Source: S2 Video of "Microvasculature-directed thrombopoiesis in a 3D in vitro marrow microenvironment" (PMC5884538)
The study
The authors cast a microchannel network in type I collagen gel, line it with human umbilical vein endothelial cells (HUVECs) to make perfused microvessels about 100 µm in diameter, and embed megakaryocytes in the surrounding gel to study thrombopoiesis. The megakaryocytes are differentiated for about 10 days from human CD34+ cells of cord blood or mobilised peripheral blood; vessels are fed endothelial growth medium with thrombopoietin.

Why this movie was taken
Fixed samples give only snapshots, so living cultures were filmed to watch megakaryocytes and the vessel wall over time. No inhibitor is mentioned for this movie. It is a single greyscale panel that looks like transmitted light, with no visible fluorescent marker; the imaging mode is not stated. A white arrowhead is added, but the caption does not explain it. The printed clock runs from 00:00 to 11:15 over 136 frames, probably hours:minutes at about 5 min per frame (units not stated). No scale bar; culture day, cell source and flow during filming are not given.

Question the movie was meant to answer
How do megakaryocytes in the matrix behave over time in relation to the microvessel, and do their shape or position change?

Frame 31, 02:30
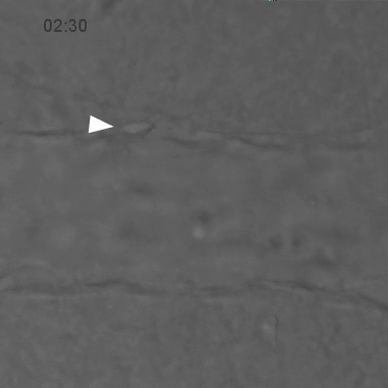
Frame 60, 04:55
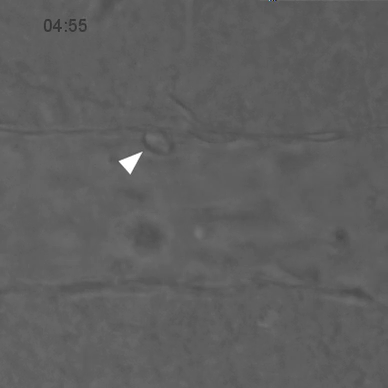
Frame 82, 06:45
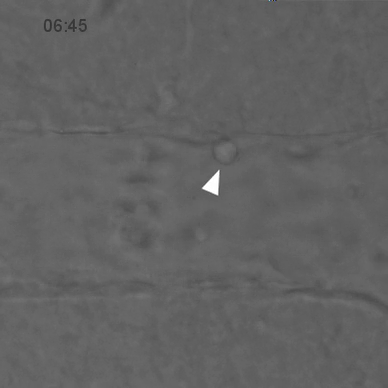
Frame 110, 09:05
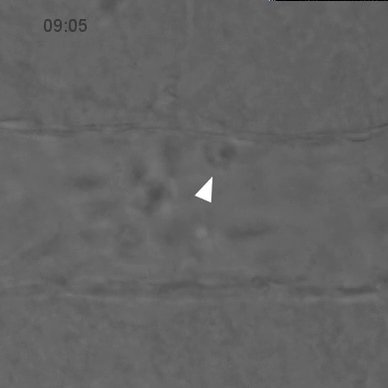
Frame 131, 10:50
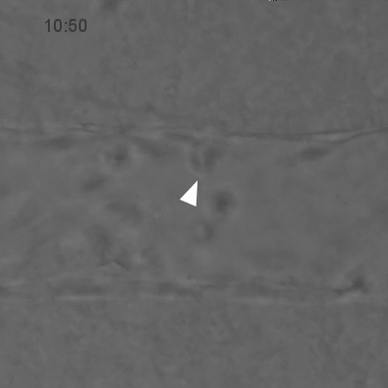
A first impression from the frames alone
The marked cell's original perch is reoccupied: a strand from the wall and a refractile body reappear at nearly the same place. Seen: from about 03:50 to 05:05 a curved strand runs from the matrix down to the near wall, much like the flank strand of the first hour. From about 05:25 a refractile body is visible within a few micrometres of the marked cell's starting position. It remains for hours, looks upright and elongated around 09:15-09:35, then fades. Inference: the site may be a lasting structure, such as an endothelial sprout stub, a collagen pocket or a lacuna, that successive cells use as a route to the wall. It could instead mean that a second cell was there all along, out of focus. It also matters for identity, because the followed cell might not be the one that started there.

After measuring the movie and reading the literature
A second cell visits the first cell's spot
In one movie, after the followed cell left its resting place beside an engineered blood vessel, a body that is probably a second cell settled at almost the same spot in the image for about four hours and then stretched towards the vessel wall, but nothing shows that a lasting structure guided it.

Three things this claim needs cannot be tested here: the depth of the two bodies, their identity, and whether the collagen holds a pocket. The one repeat test available was negative. The site was reoccupied after 1 of 2 departures by marked cells, and the two fields come from a single recording session.

Within that limit, the reoccupation is real in the image. The followed cell begins in the gel just above the wall, flattens, and slides down to the wall, leaving its place empty. Registered brightness there goes +6.0, -1.0, +3.9 and 0.0 across first visit, gap, second visit and end. In a search of the whole gel strip above the vessel, the perch shows the largest gain in both visits. The mean positions differ by 3.5 pixels, against bodies about 20 pixels wide. One region far to the left also brightens in the second period, nearly as much but slowly.

The strand does not last. The early one is a dark edge that moves away with the first cell. In the gap its contrast lies within the range of seven control segments. The later strand is a bright rod that gives way to the rounded body over about 45 minutes. It is most likely the second cell itself, stretched out.

The first reader missed the ending. At frames 112-117 the second body stretches to the wall, in much the same direction as the first. An older bright spot on the wall blurs its last positions, and crossing is not resolved. It is probably a megakaryocyte, but nothing is labelled.

Does the site attract cells? That is untested, and the hints are mixed. A dark gel mark persists through the gap, and a ring beside the perch is visible late, but both comparisons are partly circular and the ring is absent in the first hour and weak during the second visit. In S3 the vacated perch stays empty for about 9 h. One arriving cell would land within 8 pixels along the imaged wall about 5% of the time by chance, and within a cell width about 13%. Megakaryocytes crowd the wall, and the coincidence was picked afterwards, so chance remains the leading cause.

The marked cell can be traced to the wall while the perch is empty, so the perch does not threaten its identity up to frame 37.

The paper text and Figs 1-4 do not mention site reuse; supplementary figures were unavailable. Route reuse is known for immune cells in zebrafish skin and crossing-site reuse for neutrophils. What is new is one probable megakaryocyte case, without a cause.

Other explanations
1. Chance overlap in projection (about 0.6 as the cause). For: megakaryocytes are enriched over threefold at the wall, depth unknown, coincidence chosen after the fact, not repeated. Against: under uniform placement along the imaged wall a landing within 8 px has a chance of about 5%, within 20 px about 13%; these treat only one arriving cell and ignore clustering.
2. Lasting pocket or path of least resistance (about 0.15). For: close overlap; a dark gel mark at (150,107) persists (correlation 0.87 or more in frames 32-94, but the template came from frames 29-44, so partly circular, and it drops to 0.58-0.79 in frames 2-26 and about 0.73-0.75 in 110-116); a ring at (167,88) correlates 0.65-0.76 in frames 14-38. Against: the ring falls to 0.06-0.10 in the first hour and 0.23-0.33 in frames 74-92, and its 0.98 after frame 112 is circular (template from frames 119-136); strand not lasting; S3 site not reused.
3. Cell already there, out of focus (about 0.2, overlaps with 1). For: faint bright marks near (158,85-105) in frames 39-42. Against: perch flat in 27-44. A deeper cell would probably give no signal, so not excluded.
4. Rod is an endothelial cell or sprout (about 0.15). For: its lower end abuts a curved wall edge. Against: it gives way to a rounded body.
5. Followed cell mis-identified (about 0.03). Against: traceable to the wall, frames 1-37. After the abrupt change at 38-39 its later identity was not tested here.
6. Drift, focus or illumination artefact (under 0.03). Against: registration and regional search.

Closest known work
Nearest: PMC6581915 (opened, passages). Immune cells squeeze through pre-existing holes in a collagen layer in zebrafish, and a tunneller-and-follower case is discussed. Same: reuse of a matrix route. Differs: labelled collagen, other cells, and a route is actually seen.
PMC10407253 (opened, passages): second-wave neutrophils cross nearer first-wave sites than random spots. Same: successive use of sites. Differs: luminal side, many cells with statistics.
PMC11294460 (opened, passages): dendritic cells enter lymphatics at preferred multicellular junctions. Same direction, tissue to vessel; differs in cell and cue.
PMC12507435 (opened, passages): megakaryocytes build a matrix cage at the sinusoid wall; no successive occupancy in the passages read.
PMC6211653 (opened, passages): megakaryocytes enter sinusoids as large protrusions; no site reuse in the passages read.
PMC9827561 and PMC8437435: search openings only; leukocyte hotspots.
Left as new: one unlabelled, probable megakaryocyte-after-megakaryocyte overlap beside a vessel. No cause is shown.

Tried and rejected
Strand as a lasting fibre or sprout stub: rejected; between episodes its contrast lies within the range of 7 control segments. An earlier comparison with one control (mean 1.7, maximum 2.4) had left many frames above that control; the wider set removes this difference, though a very faint structure cannot be excluded. Drift or flicker: rejected. Simple fading: rejected; the body stretches to the wall. S1 or S3 as another depth of the S2 field: no template match, but the S1-S3 match was also weak, so the test is insensitive; by eye the field differs. Bright patch in S3 at (166,147): present from frame 1 and static, so not a reoccupied perch. Faint vertical line at (190,20-55), frames 48-108, as the second cell's trail: no cell seen on it.

